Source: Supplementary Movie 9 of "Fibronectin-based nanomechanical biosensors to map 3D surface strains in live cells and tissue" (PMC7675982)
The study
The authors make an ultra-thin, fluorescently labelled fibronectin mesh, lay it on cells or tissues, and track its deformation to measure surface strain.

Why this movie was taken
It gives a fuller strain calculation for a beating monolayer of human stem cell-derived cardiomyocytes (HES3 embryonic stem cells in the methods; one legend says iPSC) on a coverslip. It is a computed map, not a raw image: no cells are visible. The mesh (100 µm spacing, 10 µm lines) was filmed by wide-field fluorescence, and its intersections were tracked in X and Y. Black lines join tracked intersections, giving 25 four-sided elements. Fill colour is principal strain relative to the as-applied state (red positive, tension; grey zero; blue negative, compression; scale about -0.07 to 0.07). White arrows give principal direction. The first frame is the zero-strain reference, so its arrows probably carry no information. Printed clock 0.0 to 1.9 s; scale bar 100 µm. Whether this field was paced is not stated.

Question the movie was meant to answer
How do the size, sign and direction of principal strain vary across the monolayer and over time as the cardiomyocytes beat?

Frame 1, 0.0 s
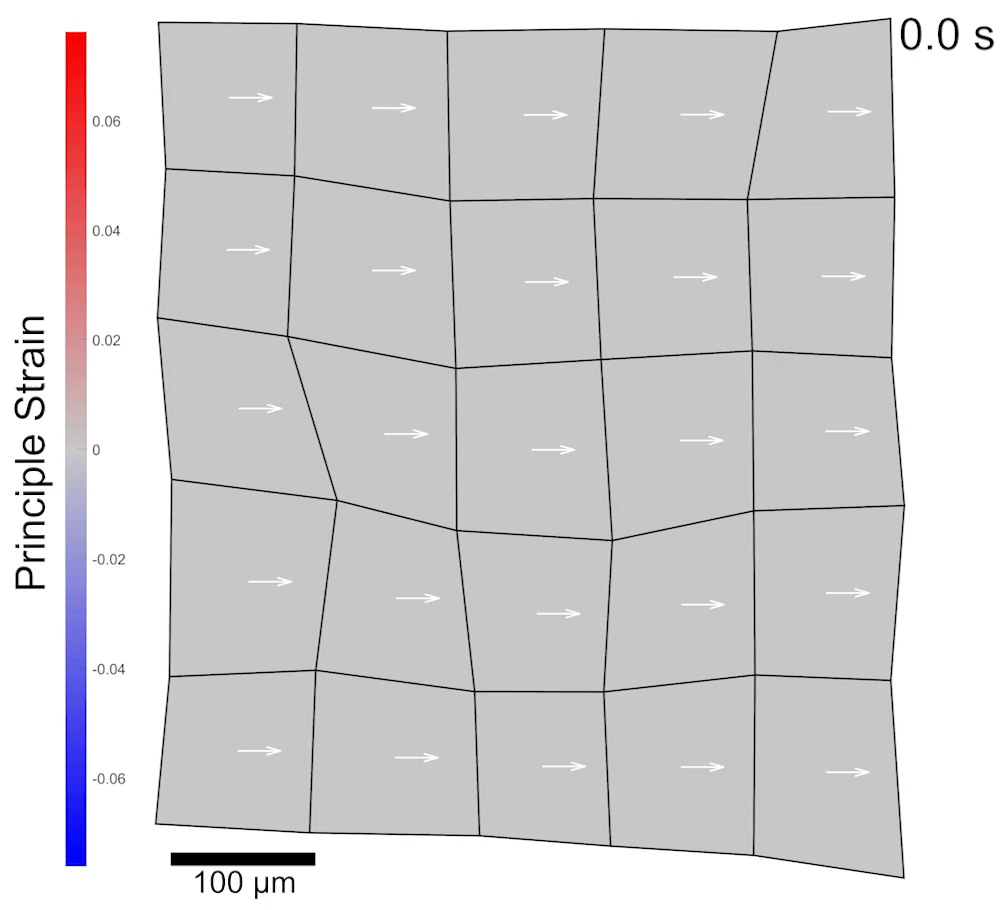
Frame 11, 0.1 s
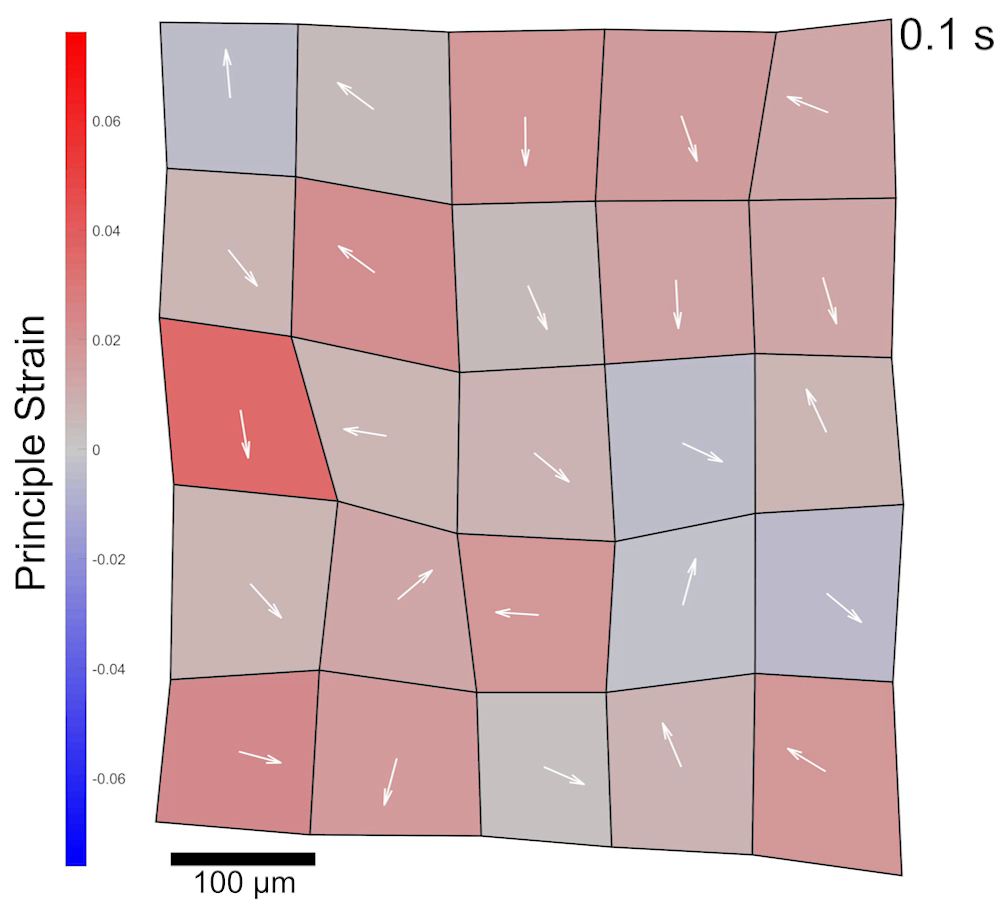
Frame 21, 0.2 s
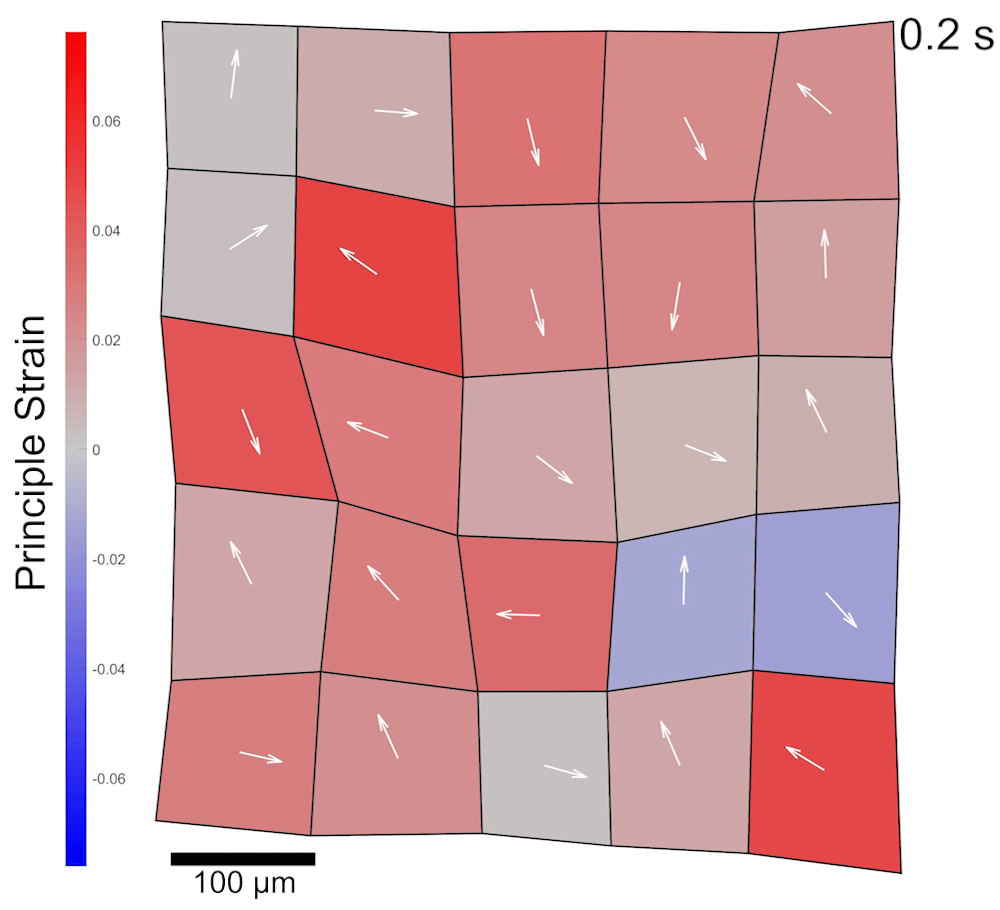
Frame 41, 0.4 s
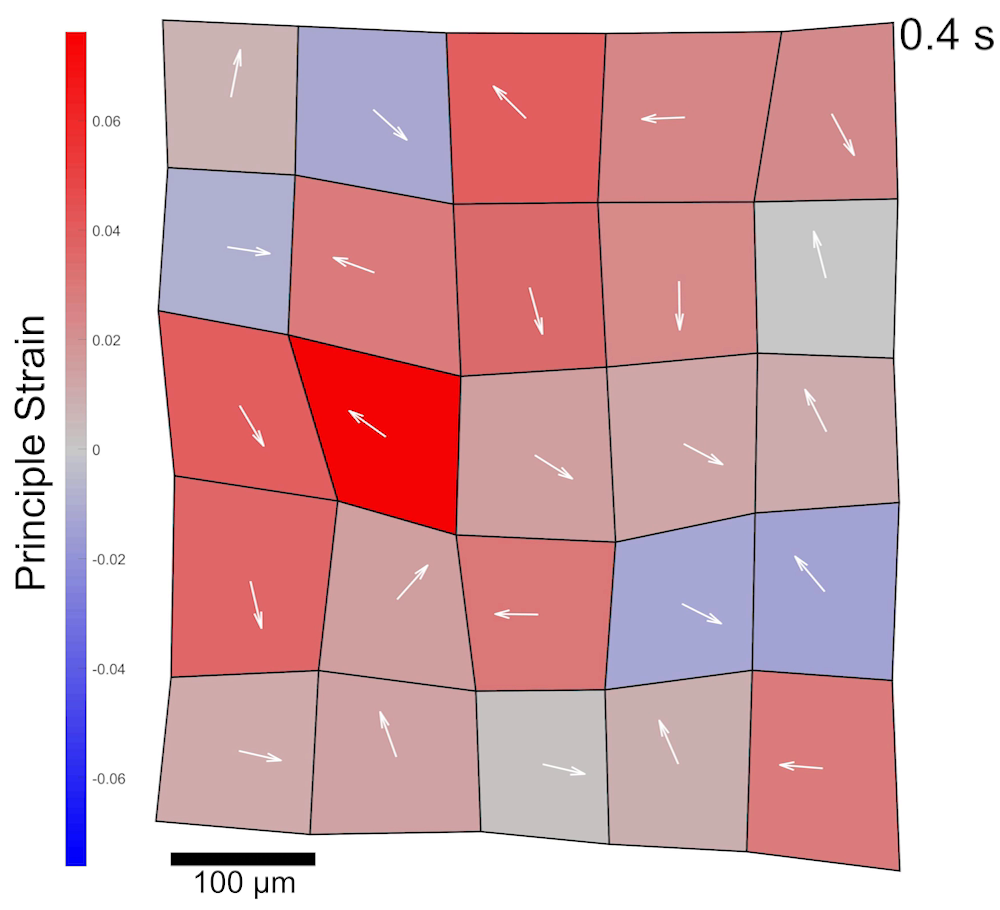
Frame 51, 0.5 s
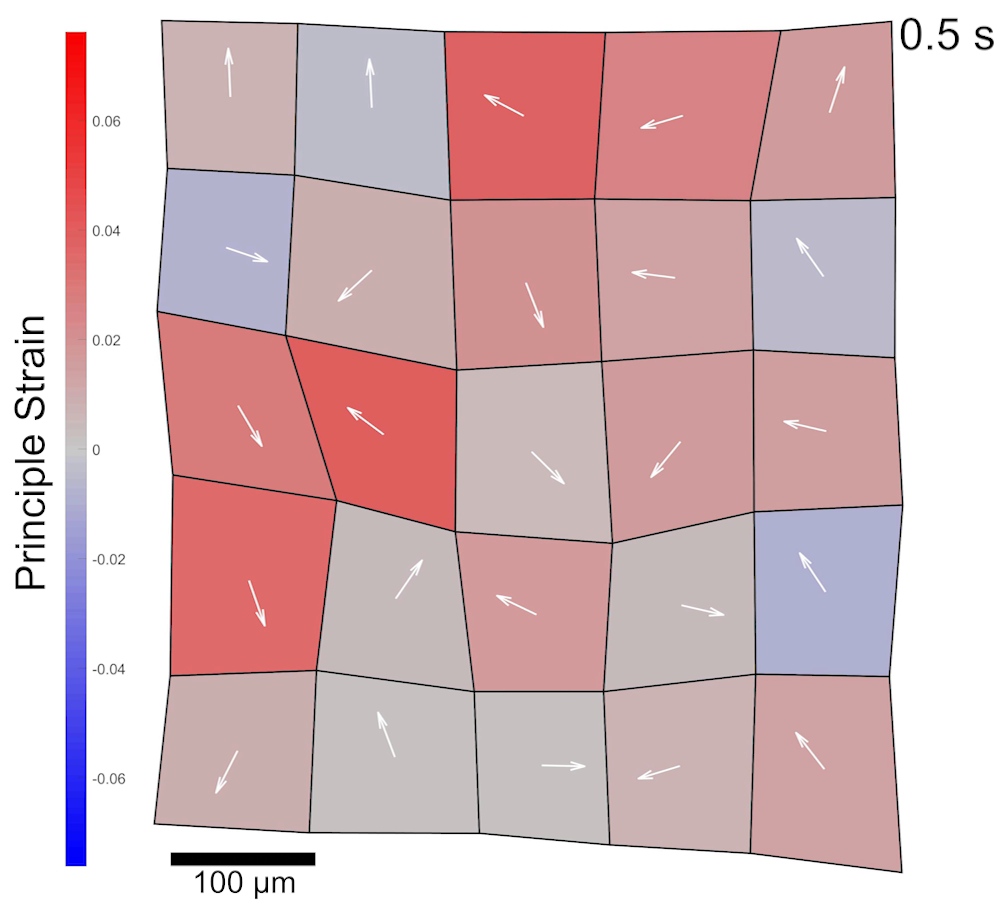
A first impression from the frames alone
The three beats can be interleaved into one composite beat sampled about every 0.033 s. The map updates every 0.1 s. The beat lasts about 0.67 s, so successive beats are sampled at shifted phases. If the rhythm is exactly 1.5 Hz, the 20 maps fall on 20 different phases. When they are re-ordered by phase, several elements follow smooth curves although neighbouring points come from different beats. The patch left of centre climbs in the order 0.2, 0.9, 1.6, 0.3, 1.0, 1.7 s and falls in the order 1.1, 1.8, 0.5, 1.2, 1.9 s. The left-margin early stretch grows in the order 0.7, 1.4, 0.1, 0.8 s. The smoothness itself argues for highly repeatable contraction and against random tracking noise. It also offers finer timing of regional shortening than the 0.1 s step used in the notes. The exact period is an inference.

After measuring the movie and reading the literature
Three heartbeats interleave into one finer beat
In one sheet of heart cells the contraction repeats so closely that three beats filmed too slowly can be shuffled into one smoother beat, although the beat interval wanders slightly, so longer stretches need a timing correction.

What went against the finding comes first. The rhythm is not exactly 1.5 Hz, no other field shows the interleave, regional timing was not demonstrated, and fast imaging of the same sheet, the cleanest test, cannot be run here.

What holds is the observation itself, in one field. Three beats, each filmed at six or seven time points, fit between one another. The element left of centre climbs and falls without a reversal in the stated order, as does the early stretch at the left margin. A free fit gives 6.65 frames per beat from the colours and 6.66 from the junction positions. Shuffling only which beat comes first among maps of the same coarse phase never gave so smooth a sequence in 5000 trials; 19 of 25 elements pass individually. Reversing the interleave destroys it.

Movie 4 shows the same field unprocessed, and Movie 9 matches its first 20 frames best (r = 0.964). There the order passes in 75 of 75 twenty-frame windows, four of them non-overlapping. Across 14 beats the tracks fold with 2.5% left-out variance. Random tracking noise cannot explain this.

Two parts of the interpretation need narrowing. Thirteen beat intervals run from 646 to 672 ms while contraction size varies by 0.7%. Time shifts learned on half the tracks improve the fold of the other half, from 7.9% to 1.6% unexplained, although choosing a better mean period alone reaches 3.1%. Second, the colour is one principal strain, not shortening: several elements are red while their area shrinks. The cause of the wander is untested, and uneven camera timing is not excluded.

Region 2 does not fold, and Region 3 folds only on a doubled 1.53 s cycle. Movie 5 agrees, but is the same recording.

The source paper plots these 2 s in time order, reports 3.84 +/- 0.06% shortening over three cycles and a 1.4 Hz rate (Fig. 4, Supplementary Figs 6, 7). I found no phase sorting there. A true frame interval near 0.107 s would reconcile 1.4 Hz with my fit.

Sorting by heartbeat phase is established (PMC8284633), as is small interval variability in stem-cell cardiomyocytes (PMC6773847). This is a new case of a known kind. One caution emerged: calcium drifts 72-110 ms against motion in 47 of 47 tiles of Movie 4, suggesting, by inference, that the channels were not filmed together.

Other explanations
1) Chance or post-hoc choice of period: 0 of 5000 shuffles in Movie 9 and 75 of 75 windows in Movie 4; under 1%. 2) Slow drift across beats mimicking phase order: the order holds on both rise and fall in (3,2), and Movie 4 was folded with a linear drift fitted; about 2%. 3) Duplicated or looped frames: raw frame differences and maps differ between beats; under 1%. 4) Exactly 1.5 Hz, metronomic: contradicted by the interval spread and by window periods of 0.6515-0.6695 s, and 1.5 Hz is not a reported pacing rate (1 and 2 Hz); about 3%, with uneven camera timing as the loophole I could not test. 5) The paper's 1.4 Hz taken literally: 37% unexplained in Movie 9 and over 100% in Movie 4 on the printed clock; a true frame interval near 0.107 s would rescue it and is not excluded.

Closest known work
Nearest opened, method: PMC8284633, retrospective gating in zebrafish heart. Same: assumes a periodic beat and aligns images by cardiac phase. Different: live organ, 200 fps, used to join separately recorded slices and not to gain time resolution in a cultured sheet. Nearest opened, biology: PMC6773847, beat-rate variability of hESC/hiPSC cardiomyocyte clusters; hESC mean 1.30 Hz (0.74-1.85), SDNN 17 ms, CV 0.020. Mine: about 1.5 Hz, CV about 0.012 over 13 intervals, within the kind already known. Not opened: PMC5754453 (abstract) and PMC6858381. What is left as new: applying phase sorting to this mesh strain data, its measured limit (interval wander), and the calcium-motion phase drift in Movie 4.

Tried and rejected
Exact 1.5 Hz: rejected. 1.4 Hz on the printed clock: rejected. Generality: not supported, Region 2 does not fold and Region 3 needs a doubled cycle. Regional timing from the composite: the script failed (one junction untrackable), so no regional lag is claimed and the reader's 'finer timing of regional shortening' is undemonstrated. First wander correction was partly circular; replaced by a split-half test. First calcium drift estimate was weak (half-field correlation 0.34); repeated with the mesh masked in 47 tiles. Calcium conduction map: not used; many tiles weak or contaminated. First segmentation (20 of 25 elements) and first equal-scale alignment failed and were replaced (2.4 px residual). Movie 9 appears squeezed in x by about 12% relative to Movie 4.

